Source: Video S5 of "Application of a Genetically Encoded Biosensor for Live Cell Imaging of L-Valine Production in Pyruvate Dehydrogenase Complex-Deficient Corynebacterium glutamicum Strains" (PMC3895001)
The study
The authors put a fluorescent amino acid sensor (Lrp-sensor) into the chromosome of engineered L-valine-producing C. glutamicum strains and film single cells in microfluidic chambers.

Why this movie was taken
It follows microcolonies when small amounts of complex medium (0.5% BHI) are present. Cells first receive CGXII minimal medium with 154 mM acetate, 222 mM glucose and 0.5% BHI; the medium is then changed to 222 mM glucose and 0.5% BHI, without acetate, to trigger L-valine production. The caption names the ΔaceE Δpqo Δpgi sensor strain, but the opening title card says ΔaceE Δpqo Δpgi Δpyc, so the exact strain is unsure. Phase contrast is grey; yellow is eYFP, the sensor output, which rises with L-valine (also leucine, isoleucine, methionine) inside the cell. Six panels: Colonies 1-3 on top, 4-6 below. Chambers are 40 × 40 µm and 1 µm high. Images were taken every 15 min; the time of the medium change in this movie is not given. Scale bars 10 µm.

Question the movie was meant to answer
How do growth and sensor signal of individual cells behave over time in each colony, before and after the medium change?

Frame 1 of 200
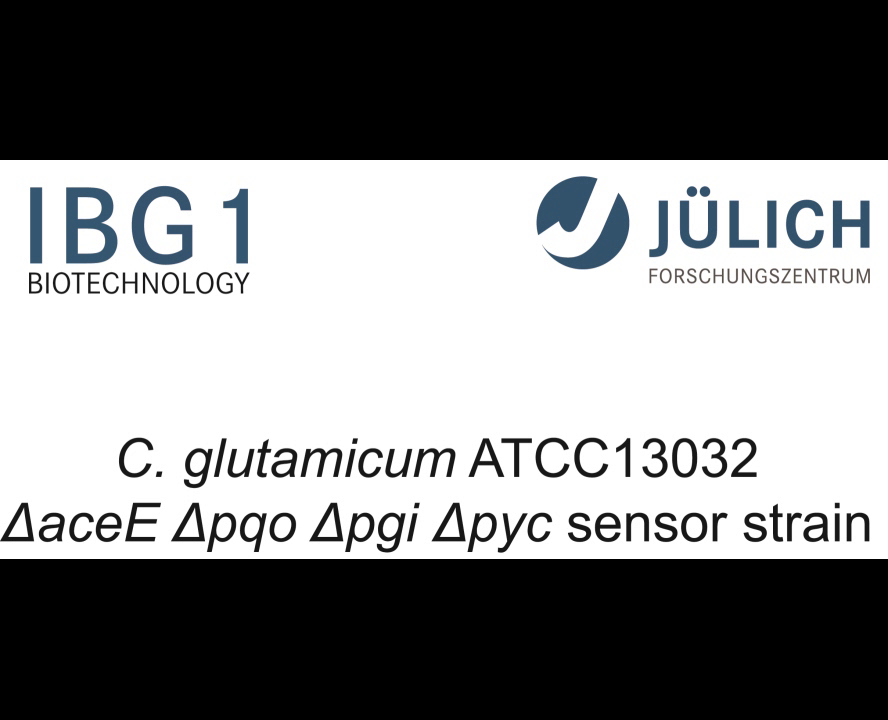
Corynebacterium glutamicum is a rod-shaped soil bacterium that grows from its poles, and these strains are rewired so that pyruvate flows toward L-valine. Without aceE, the cell lacks a working pyruvate dehydrogenase complex and cannot turn pyruvate into acetyl-CoA by that route, so it normally needs acetate to feed the TCA cycle and lipid synthesis. Loss of pqo closes the pyruvate-to-acetate bypass, and loss of pgi pushes glucose through the pentose phosphate pathway, yielding NADPH for valine synthesis. The title card adds Δpyc, which would remove pyruvate carboxylase and spare still more pyruvate, but the caption omits it, so the genotype stays open.

In the sensor, as known from other work, Lrp binds branched-chain amino acids or methionine and activates the brnFE promoter, here driving eYFP. Because eYFP is generally stable, its brightness reflects past synthesis and dilution by growth as well as current valine.

Withdrawing acetate should slow growth and release valine production. BHI complicates this: it may sustain some growth, and its amino acids and peptides could themselves trigger Lrp.

This frame is only the title card, so no cells are visible, and their starting growth and sensor state cannot yet be judged.

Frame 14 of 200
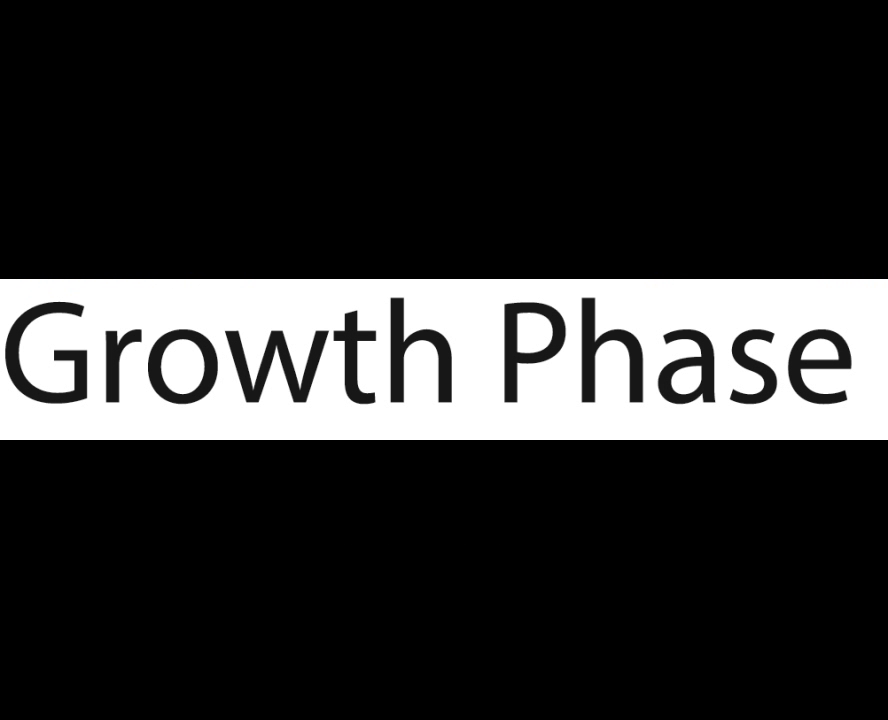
The cells are still not in view; a card reading "Growth Phase" only announces the first stage, so this interval says nothing yet about growth or sensor output. By the protocol, this stage should be the one with acetate, glucose and BHI together. Acetate can then be activated to acetyl-CoA without the missing pyruvate dehydrogenase complex, feeding the TCA cycle and the making of fatty and mycolic acids for the new envelope at the poles.

In related PDHC-deficient strains, valine accumulates little while acetate lasts and mainly after growth stops. The simple expectation is therefore dividing cells with low eYFP, each division diluting any reporter carried over from the preculture. Cells that already glow in this phase would more likely reflect BHI-derived leucine, isoleucine, valine or methionine acting on Lrp, or inherited eYFP, than the production that acetate withdrawal is meant to trigger.

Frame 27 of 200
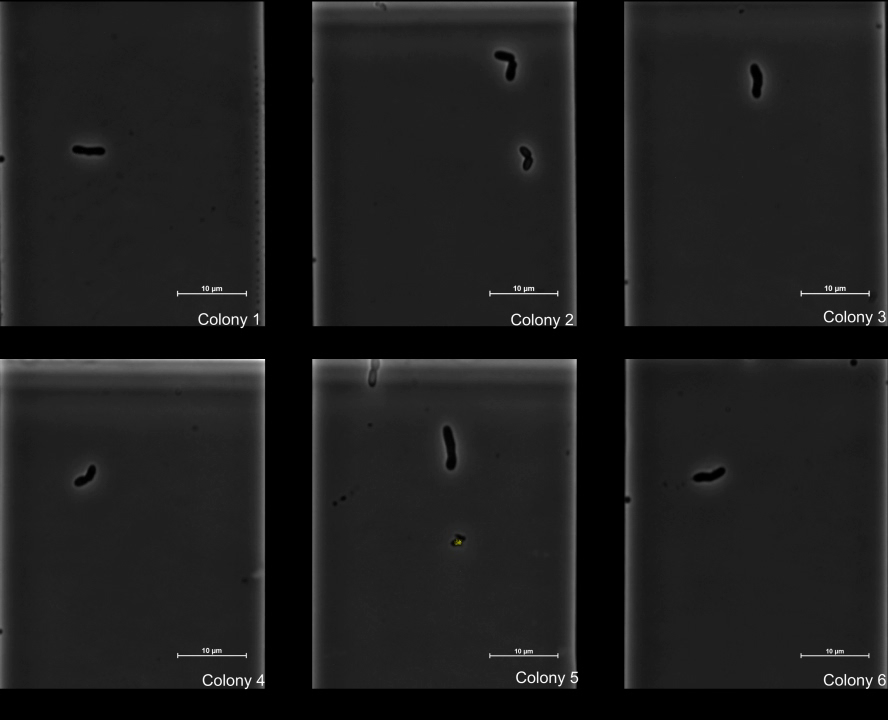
The founder cells enter the growth phase with the sensor essentially off. Each chamber holds only one or two rods or joined pairs, and nearly all lack visible eYFP, so they carry little reporter from the preculture. BHI has not visibly switched on Lrp either, although how long the cells have been exposed is unknown.

Several founders seem to be caught in the division cycle. The upper pair in colony 2 is bent almost at a right angle, and the lower one and colony 4's founder are also kinked. This fits the "V-snapping" known in corynebacteria, where the outer wall tears on one side after septation and leaves the daughters hinged. Colony 5's rod, over 6 µm long, is probably close to division or slightly delayed.

The exception is a small, irregular, fluorescent body below that rod. It is probably a shrunken or damaged cell retaining eYFP, or autofluorescent debris, rather than a healthy producer; whether it grows will help decide.

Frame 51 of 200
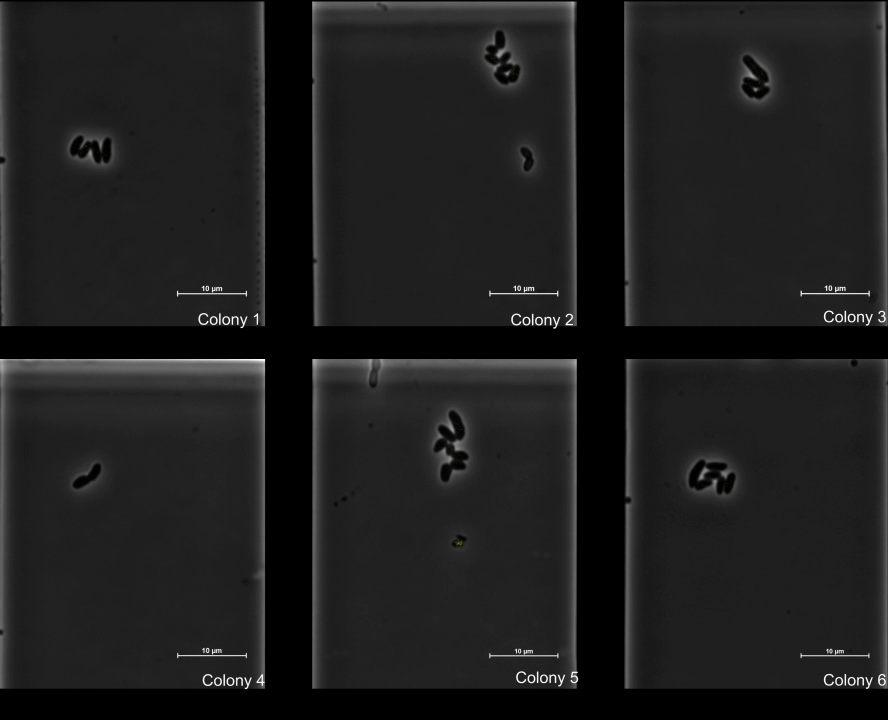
Most founders now run through repeated growth and division, so acetate plus BHI is evidently supplying enough acetyl-CoA and building blocks for new cells. Colonies 1, 3, 5 and 6 and the upper pair in colony 2 reach roughly four to seven cells each and two to three times their starting cell area. Daughters swing abruptly from straight rods into V shapes and then zigzag chains, as expected for the fast mechanical V-snapping known in C. glutamicum (PMC4999543). Colony 5's long rod was nearing division, not arrested.

Growth is uneven: colony 4's founder has lengthened by only about a third, mostly late in this stage, and colony 2's lower pair has not changed. Their kinks therefore recorded an earlier division, not active cycling as I suggested. Since close neighbours share the medium, the lag probably reflects cell history or damage.

The sensor is silent for most of this stage, but over its last few images a faint eYFP trace rises in colonies 1, 2 (upper group), 3 and 5, barely in colony 6, and not in colony 4. Lrp activation may thus be starting while the movie still labels the phase as growth, through BHI amino acids, early valine, or a medium change slightly before the card. The fluorescent body in colony 5 has not grown and has dimmed somewhat, favouring a damaged cell or debris.

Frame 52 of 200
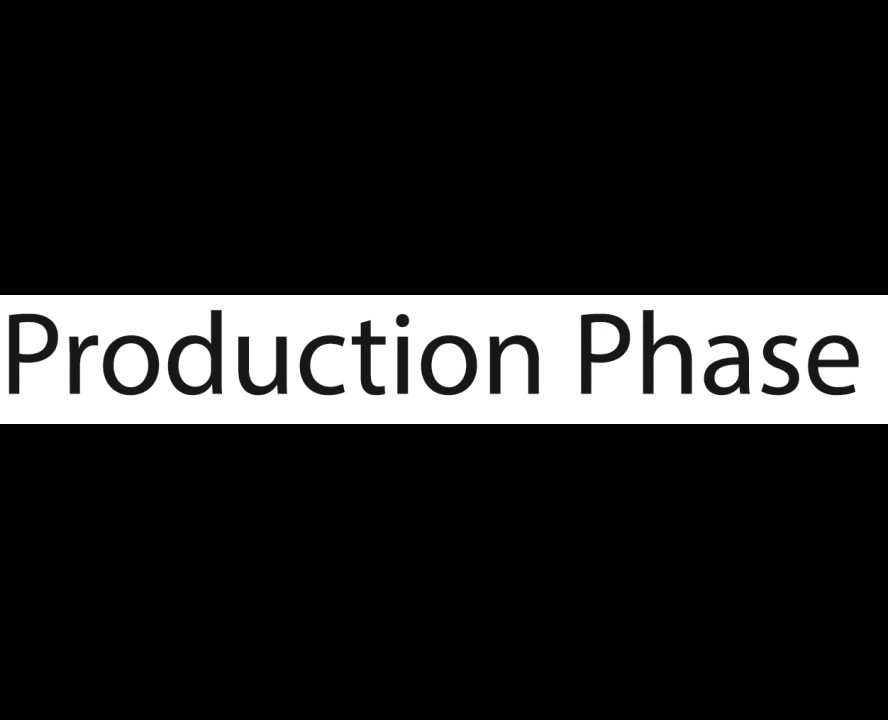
The cells are hidden behind a card reading "Production Phase", so their response cannot be seen yet. The card places the switch to glucose plus BHI without acetate here in the movie, with most colonies entering it as small, nearly sensor-dark groups of about four to seven cells.

Losing acetate should cut the main supply of acetyl-CoA, slowing the TCA cycle and lipid synthesis while glucose still yields pyruvate. Acetohydroxyacid synthase can then condense two pyruvates in the first step toward valine.

BHI is present in both phases and the cells stayed almost dark with it, so a strong later eYFP rise would point more to acetate withdrawal than to BHI alone. The trace that had already begun in several colonies means the card may not mark the very start of Lrp activation. Slower growth would also dilute eYFP less, so brightness must be judged against division. Some delay is expected, since valine must build up and eYFP must be made and mature.

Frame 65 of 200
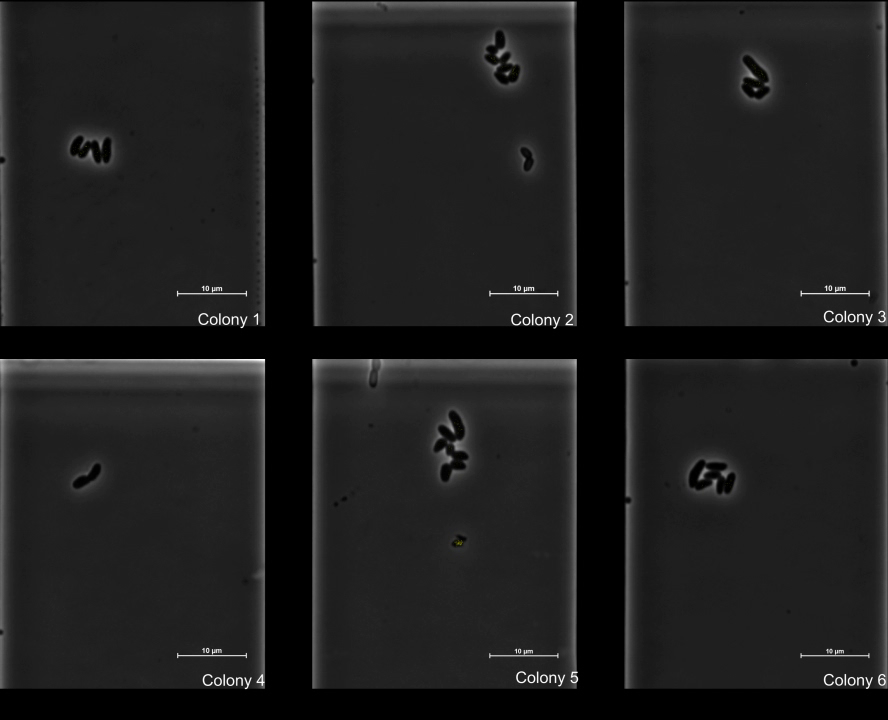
The cells show no new behaviour here, because the picture after the card repeats the last growth-phase image: every rod in every colony has the same shape, position and faint eYFP as just before it. No response to acetate withdrawal can therefore be read from this interval, and darkness here does not mean the cells fail to make valine.

The image does fix the baseline for growth and sensor output. Five colonies hold compact groups of roughly four to seven rods, with the same weak eYFP trace in colonies 1, 2 (upper group), 3 and 5 as before. Colony 4's kinked pair and colony 2's lower pair are the laggards and start production with the fewest divisions behind them. The small body in colony 5 still fluoresces without having grown.

Once acetate is gone, residual acetyl-CoA and acetate must run down, valine must accumulate and eYFP must be made and mature, so a lag before strong signal is expected.

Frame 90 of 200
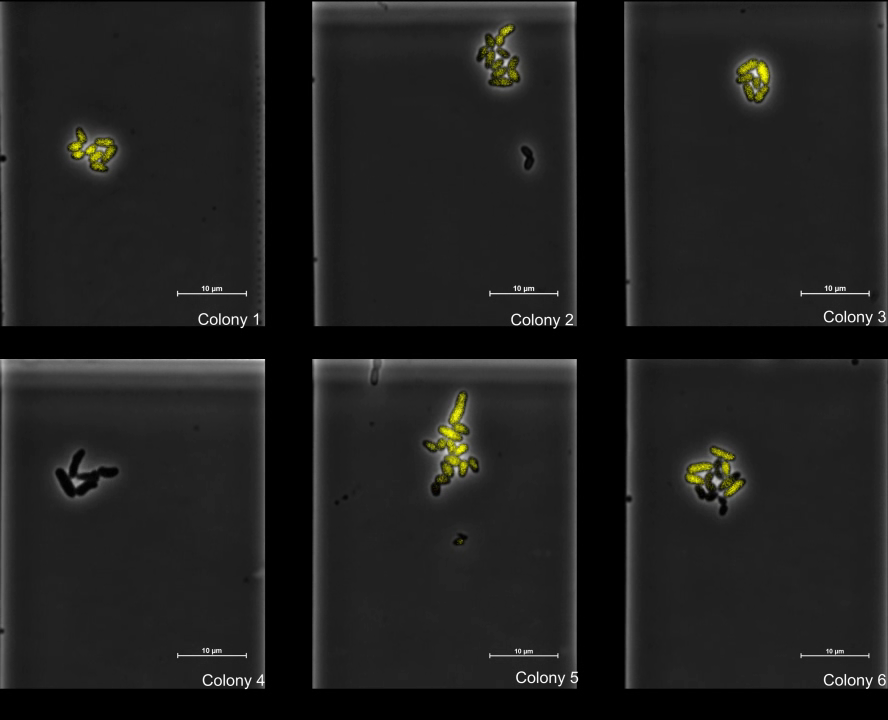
Most cells now accumulate enough Lrp effector, probably valine, to drive eYFP strongly, while growth continues somewhat more slowly. In colonies 1, 2 (upper group), 3, 5 and 6 the signal builds progressively rather than flashing on, as expected for a stable reporter being transcribed and matured. If two frames equal one 15 min image, the steep rise starts a little over an hour after the card; colonies 3 and 5 lead, and colony 1 starts later but catches up quickly. Colonies 1-3 gain at most about two thirds in area, where they had more than doubled over a similar time with acetate. With BHI unchanged, this favours pyruvate diverted into valine over BHI amino acids as the main trigger, although a faint trace was already present before the card.

The response is cell-specific. Colony 6 splits into bright rods and dark sisters, some of which are still dividing, and the outermost lower cell of colony 5 dims, perhaps diluting its eYFP as it grows. Colony 4 stays fully dark yet more than triples its cell area, going from a kinked pair to about five long cells, so its lag was not lasting damage. Fast growers probably spend pyruvate and valine on biomass, using BHI nutrients.

Arrest alone is not enough: colony 2's lower pair neither grows nor glows, so it is probably metabolically inactive.

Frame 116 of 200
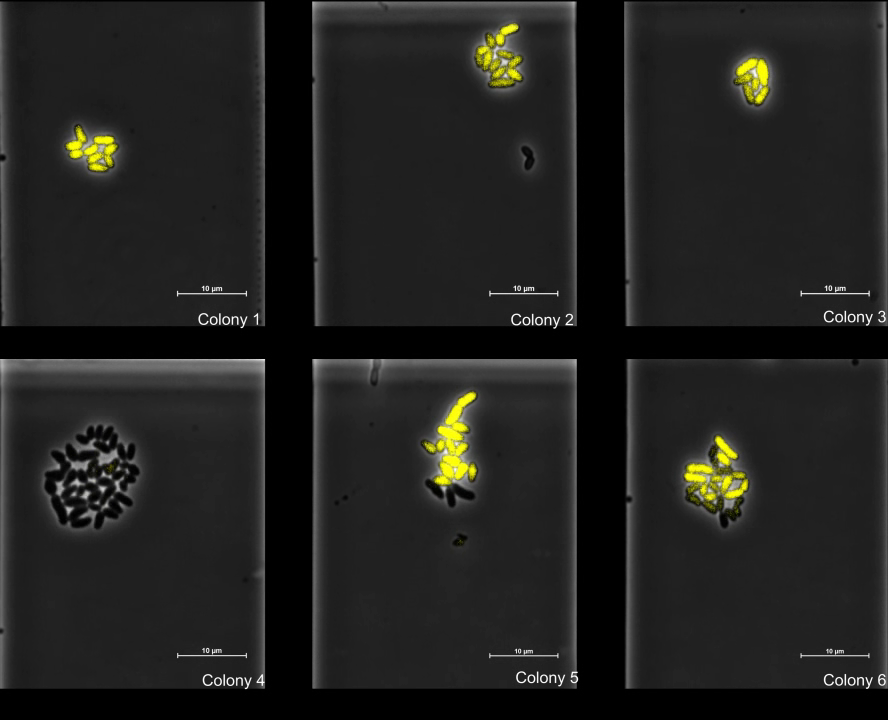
The population is separating into two states: cells whose growth is tailing off and that keep accumulating eYFP, and cells that divide and stay dark. Colonies 1, 2 (upper group) and 3 add few or no cells and enlarge only by roughly a third to a half while brightening steadily, as expected if pyruvate they cannot turn into acetyl-CoA flows to valine while slow growth dilutes the reporter little. The long bright rod in colony 5 still divides late, so production does not strictly forbid division.

Colony 4 goes from about five long cells to more than 40 shorter ones, while its cell area rises nearly fourfold; much of the jump in number is long rods dividing. If two frames equal 15 min, its area doubles in under two hours, faster than most colonies managed with acetate. BHI nutrients probably sustain it, though why only these cells exploit them is unclear; an adapted or suppressor lineage is possible. A few of its inner cells now glow faintly.

Colony 5's dimming lower cell turned dark and then produced several dark rods, supporting dilution plus lowered sensor expression. In colony 6, many dark sisters gain signal while the outermost keep dividing, so some cells switch later.

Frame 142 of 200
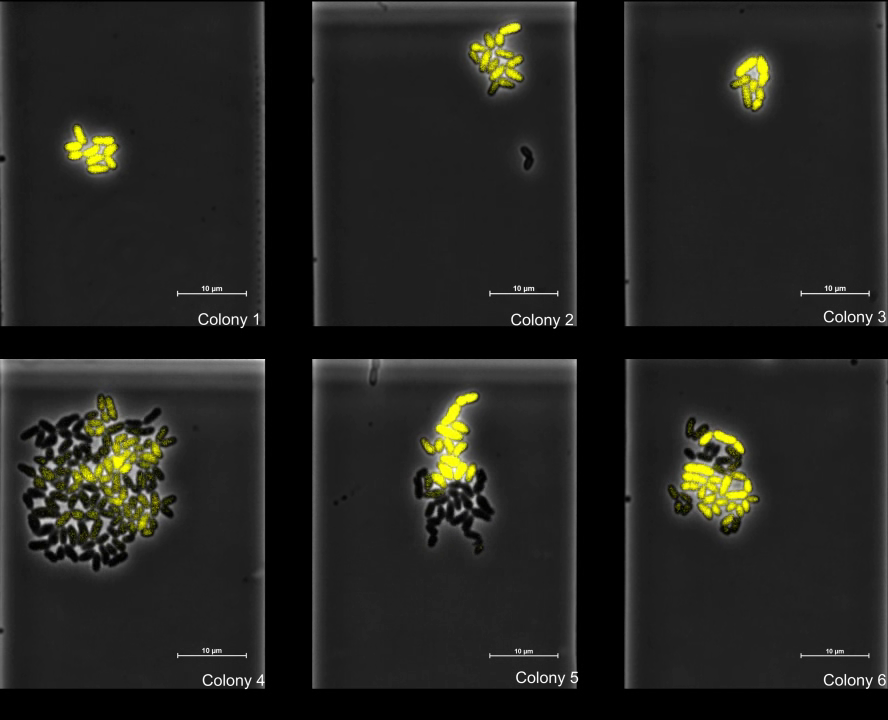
Colony 4 now switches on the sensor while it is still growing, from more than 40 to well over 100 cells. eYFP builds first in a few inner cells, then appears at lower levels in a widening patch of neighbours, including some at the edge, while many outer cells stay dark. Its patchiness suggests related cells slowing and overproducing valine together, perhaps helped by local nutrient depletion. This weakens my idea of a fixed suppressor lineage and favours a changeable metabolic state.

Valine leaking from producers seems insufficient by itself: colony 5's dark lineage multiplies to nearly 30 cells against its brightest rods, most without lighting, although two rods touching the producers begin to glow. The growing dark chain pushes the small fluorescent body outward; it has still not grown, which fits a dead cell or debris.

In colony 6, dark cells multiply around an intensely fluorescent upper rod group, which bends into an arc, probably under their pressure, while more cells in the main cluster brighten. Colonies 1-3 enlarge only by some 15-20 percent and stay bright, though display saturation may hide further eYFP accumulation. In colony 2 one producer at the lower edge still divides, leaving a dimmer daughter. Colony 2's lower pair remains inert.

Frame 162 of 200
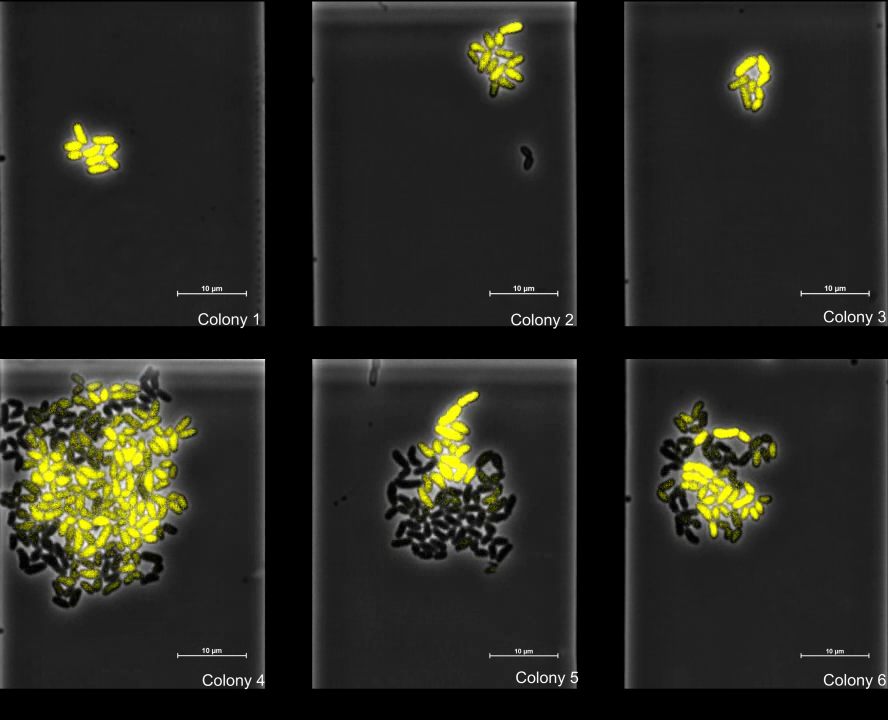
Colony 4 is shifting from growth toward production: eYFP rises progressively in its central and right-hand cells and in a second group at left, so most cells now report high Lrp effector, probably valine. Sensor-dark rods persist mainly along the left, upper and lower margins. Some still multiply, such as a dark rod at the upper edge that becomes a small cluster, and the colony expands to the chamber's side. Yet rods bordering open space on the opposite side are bright, so nutrient depletion inside the colony cannot be the whole trigger.

Colony 5 gives a mixed answer. Its dark lineage reaches some 60-70 crowded cells and most stay dark, but a few beside the old producers become strongly fluorescent and others nearby or inside gain weak signal. Inherited metabolic state probably matters more than density, with contact or leaked valine as a possible local aid.

In colony 6, dark and faint cells proliferate around producers and push the bright upper rods apart. Some faint left-hand cells seem to yield darker progeny, so weak induction may be reversible by dilution. Colonies 1-3 remain bright and essentially non-growing.

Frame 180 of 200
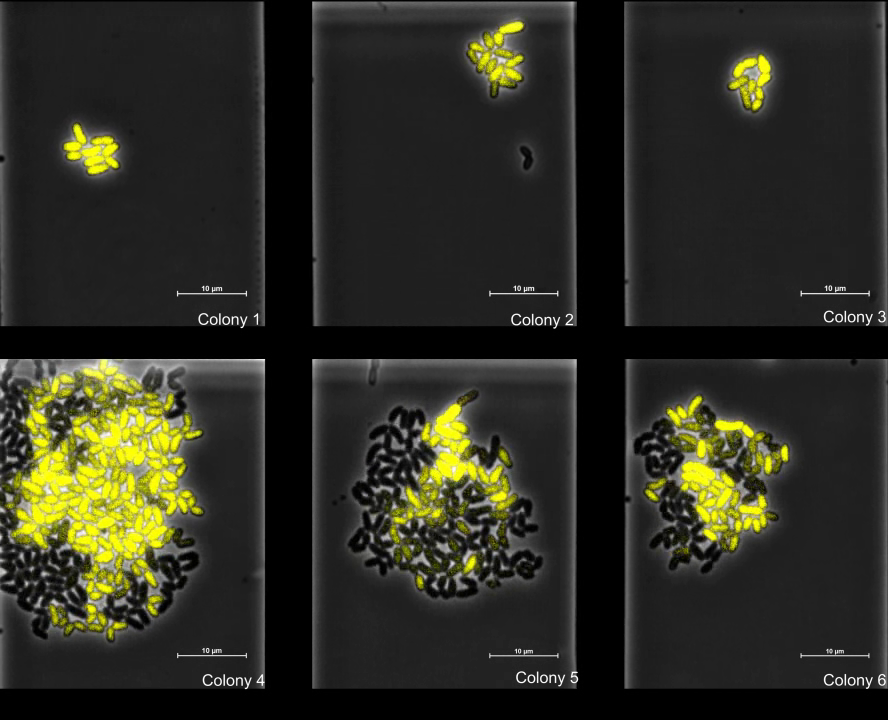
Induction now spreads through colony 5's fast-growing dark lineage. As the lineage expands to well over 100 cells, eYFP rises beside the old producers and in scattered interior rods, while most outer cells stay dark and keep dividing. I therefore gave crowding too little weight: local BHI depletion, slower growth or valine leaking from producers probably helps set the switch. Position is not everything, since colony 4 has bright rods along its open edge and a few dark ones inside.

Colony 4's core brightens further while dark rods multiply in coherent patches along its left and lower margins, as expected if sisters inherit a growing state. Colony 6 repeats this, with its upper-left cells brightening and dark rods proliferating below them.

Colony 5's outermost bright rod loses most of its eYFP gradually, over roughly an hour and a half, without visibly growing. Dilution cannot explain this; membrane damage with leakage or acid quenching of eYFP is more likely. Colonies 1-3 remain bright and static.

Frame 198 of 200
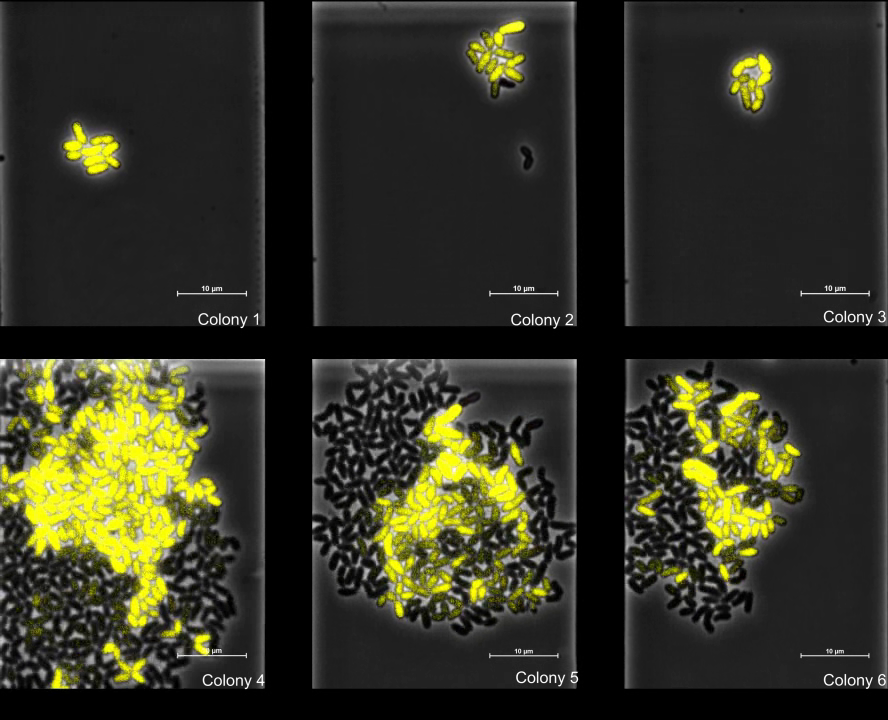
Growth now outruns production in colonies 4 and 6, where sensor-dark rods multiply much faster than the bright cells and producers become a shrinking share. In colony 4, dark patches fill the lower chamber while the bright core barely expands and isolated producers are pushed outward. Some lower-left dark rods gain faint eYFP, so switching continues at a low rate. In colony 6 the dark area more than doubles while the bright area grows by about half.

Colony 5 goes the other way by region. Its bright area roughly doubles as many lower cells switch on around a dimmer interior, while its upper-left dark lineage spreads to the chamber wall without lighting, even beside the brightest rods. Crowding or leaked valine thus cannot alone set the switch; inherited metabolic state, modified locally, fits better.

Colonies 1 and 3 stay bright and static, but in colony 2 one moderately fluorescent rod at the lower edge turns dark within about an hour without clear growth, while its dimmer neighbour keeps its signal. Like colony 5's outermost rod, now fully dark, it probably lost eYFP through damage, although lysis is not visible.

